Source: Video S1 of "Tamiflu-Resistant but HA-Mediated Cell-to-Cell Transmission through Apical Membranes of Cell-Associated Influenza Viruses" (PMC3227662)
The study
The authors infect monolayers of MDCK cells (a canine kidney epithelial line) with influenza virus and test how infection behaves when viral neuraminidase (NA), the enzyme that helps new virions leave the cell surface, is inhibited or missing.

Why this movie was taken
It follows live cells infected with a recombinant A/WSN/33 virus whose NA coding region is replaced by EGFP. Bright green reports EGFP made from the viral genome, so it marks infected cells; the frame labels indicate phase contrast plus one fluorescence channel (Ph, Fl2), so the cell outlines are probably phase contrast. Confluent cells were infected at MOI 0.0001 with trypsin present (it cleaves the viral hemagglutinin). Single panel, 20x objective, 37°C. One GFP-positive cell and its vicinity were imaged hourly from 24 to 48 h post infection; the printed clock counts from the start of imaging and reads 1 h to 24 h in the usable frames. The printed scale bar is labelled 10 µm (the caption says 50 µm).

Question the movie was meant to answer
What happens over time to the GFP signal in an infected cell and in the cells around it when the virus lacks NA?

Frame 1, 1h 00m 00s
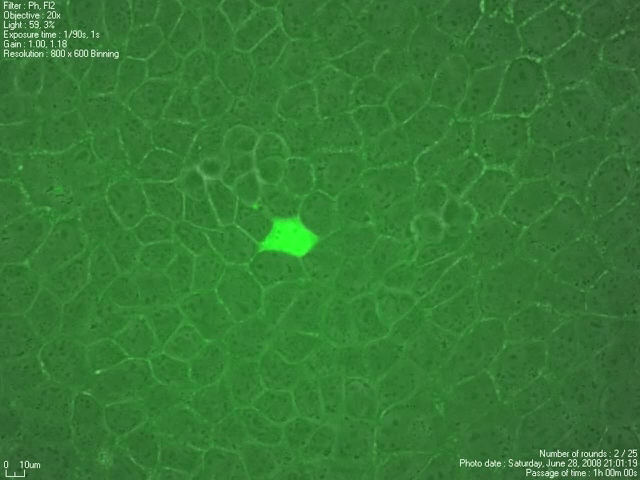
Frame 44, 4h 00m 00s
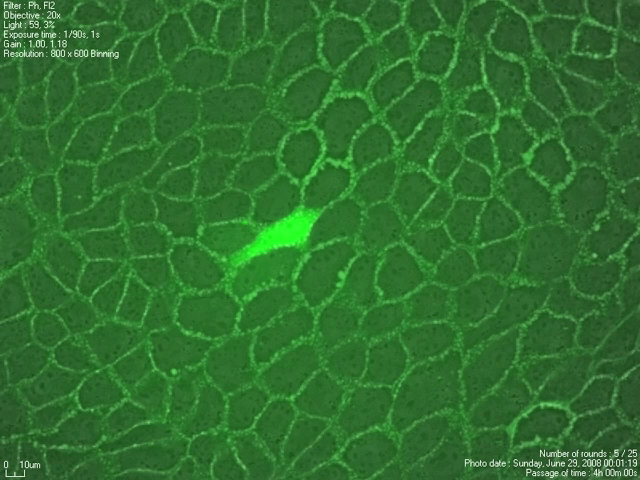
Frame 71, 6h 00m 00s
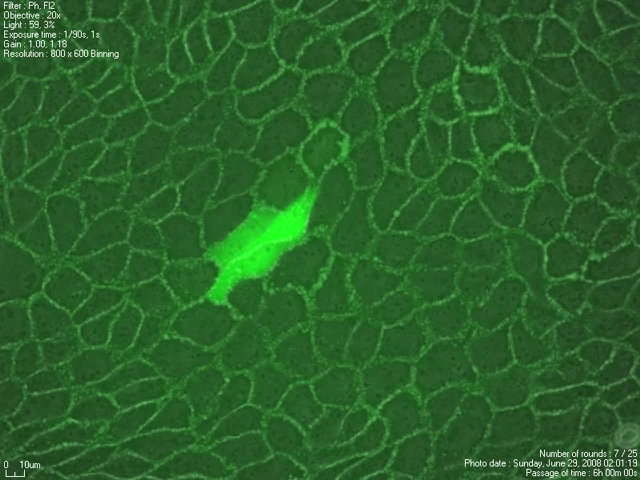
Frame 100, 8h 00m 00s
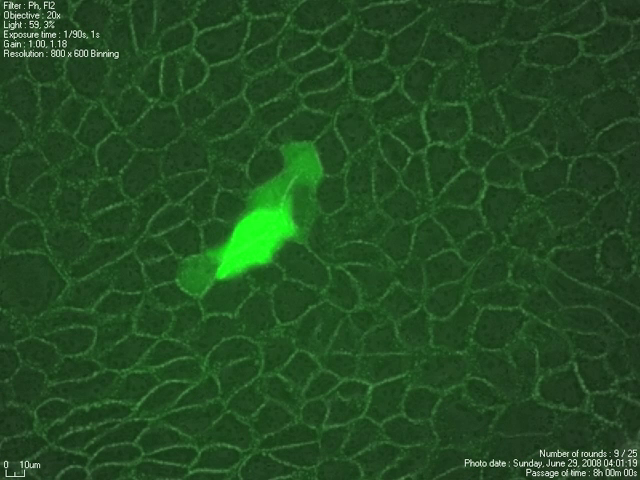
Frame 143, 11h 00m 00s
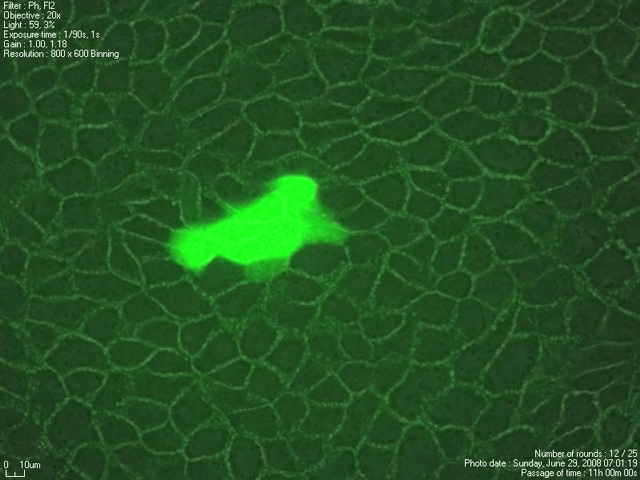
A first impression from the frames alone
The founder looks younger than the inoculation: neighbours are negative about 25 h post infection, yet later rounds take only about 6-8 h. Seen: at clock 1-2h (about 25-26 h post infection) one cell is strongly EGFP-positive and every neighbour is at background. Two neighbours become clear by 5h, and later recruits follow earlier ones by roughly 6-8 h. Inference: a founder infected at time 0 and passing virus at the later pace should already have had positive neighbours before imaging began. Either the founder was infected many hours after inoculation (slow uptake of NA-lacking virus, delayed HA cleavage, or virus arriving from another cell, meaning longer-range transfer), or the first transmission is unusually slow. This weakens the notes' assumption that the inoculum infected the founder directly and promptly. A founder chosen because it was still single would give the same picture.

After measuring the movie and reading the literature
A lone infected cell at one day
In one filmed focus, the first infected cell was already bright a day after virus was added while its neighbours began to glow only 3-4 hours into filming, but because filming began late and followed one chosen cell, the movie cannot show whether that cell caught the virus late or passed it on slowly.

What cannot be tested comes first: nobody filmed this founder before 24 h, only one plus-trypsin focus was filmed, and about half of the founder's pixels are clipped. Its infection time is unknown, so any cause is inference.

What is seen is solid for that one focus. The founder, a single MDCK cell carrying NA-lacking EGFP influenza virus, is already bright in the printed 0 h panel. Its surroundings show no local excess in 8 of 8 sectors at 1 and 2 h. One sector is marginal at 3 h, and four are raised at 4 and 5 h. A cruder comparison with the whole field seemed to show signal in 6-7 of 8 sectors at 1-3 h, but brightness declines smoothly far beyond the neighbours, as uneven lighting would give. Neighbour onset is thus 3-4 h, slightly before the first reader's estimate.

Later spread is no mystery. Five of five traced outer cells light up about 4-8 h after a positive cell they touch, if contact identifies the donor. The founder probably turned on at least 2-3 h before filming, so its gap to the first neighbours is at least about 6 h and may match the later pace. Only the long unfilmed day makes it look odd.

The likeliest account is selection of a slow focus. The caption says a single positive cell was found and followed, and dishes reached the microscope at 24 h, so the paper's 'first appeared at 24 h' is really first looked at. At 36 h this focus is shorter than 7 of 7 published uninhibited foci that I read by eye, so it does lag, although those panels are chosen and elongated. Wild-type WSN under oseltamivir has single positive cells at 8 h and clusters at 24 h.

Why it was slow stays open. Late infection from unremoved inoculum is possible, but large foci also form in cultures washed after one hour, so it is not the general rule. A single-hit founder starting slowly is plausible from influenza modelling and HIV. Against it, oseltamivir did not increase shedding to neighbours for WSN-NA strains. No other positive cell is in the field at 1-4 h, so a distant donor has no positive support. Video S2 cannot test the delay because spread is blocked.

The source paper prints these images and the 5-6 h delay but does not compare rounds. The useful residue is a caution: read 5-6 h as time from first sight.

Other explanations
These overlap with selection: they are causes of a slow focus, so the figures need not add to 100%.
1. Late infection of this founder (about 35%, untested). For: first gap of at least 6 h matches later 4-8 h gaps; live-imaging Methods state no wash; halo near the founder at 1-4 h is 13-18 at 5 px, against 39 around the cluster at 8 h, but cluster size and focus differ. Against late infection as a general rule: Fig 5 cultures were washed after 1 h, yet large foci formed at 36 h, and one cell was positive despite apical antibody added after adsorption.
2. Prompt infection, slow first transmission (about 30%, untested), for example a single-hit founder whose neighbours receive many virions. For: fewer genomes give slower vRNA onset in a model; multiple infection speeds HIV onset. Against: oseltamivir did not raise shedding to neighbours for strains with WSN NA in A549 cells; founder GFP was already strong at 0 h; virions per cell not measured.
3. Founder infected by a distant infected cell (about 5%). No second positive cell in the field at 1-4 h; the rest of the dish is unseen.
4. Display artefact hiding earlier neighbours (about 7%). Background falls from 123 to 72 over 1-8 h and the field is unevenly lit; but local contrast is 0 of 8 at 1-2 h.
5. Division producing the first two positives (under 3%). Both are separate dark cells at 2-3 h.

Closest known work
Nearest: PMC3227662, the source (opened). Same focus and same delay from first sight. Left as new: only the remark that onset is left-censored and that the single stage is long relative to later rounds, in 1 focus.
PMC4673863 (opened by passages): MDCK single-cell PR8 study; its model gives slower vRNA onset and lower yield at low genome input. Principle the same; no neighbour imaging, NA present.
PMC10294670 (opened by passages): NA activity affects virions shed to neighbours; WSN-NA strains did not respond to oseltamivir. Measures shedding, not onset.
PMC5094736 (opened by passages): HIV cell-to-cell spread gives 19-35% earlier onset through multiple infections. Different virus.
PMC6563287 (opened by passages): review supporting a role of NA in entry; no founder timing.
PMC5216422, PMC8443049 (abstract openings in search only): nanotube spread of influenza; relevant only to the distant-donor rival.

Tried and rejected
Whole-field sector test: apparent early neighbour signal, replaced by a local-contrast test after the radial profile showed smooth uneven lighting. Founder age from brightness: clipped; summed excess rises 191, 213, 243 thousand over 1-3 h but area rises 1731 to 2123 px. Founder age from halo: cluster size differs. Founder age from death: rounded bright cells at 17-18 h cannot be traced to the founder. Video S2 founder rounds early: different trypsin condition, not a clock. Threshold measurement of published foci: image files not in the sandbox, so lengths are eye readings.

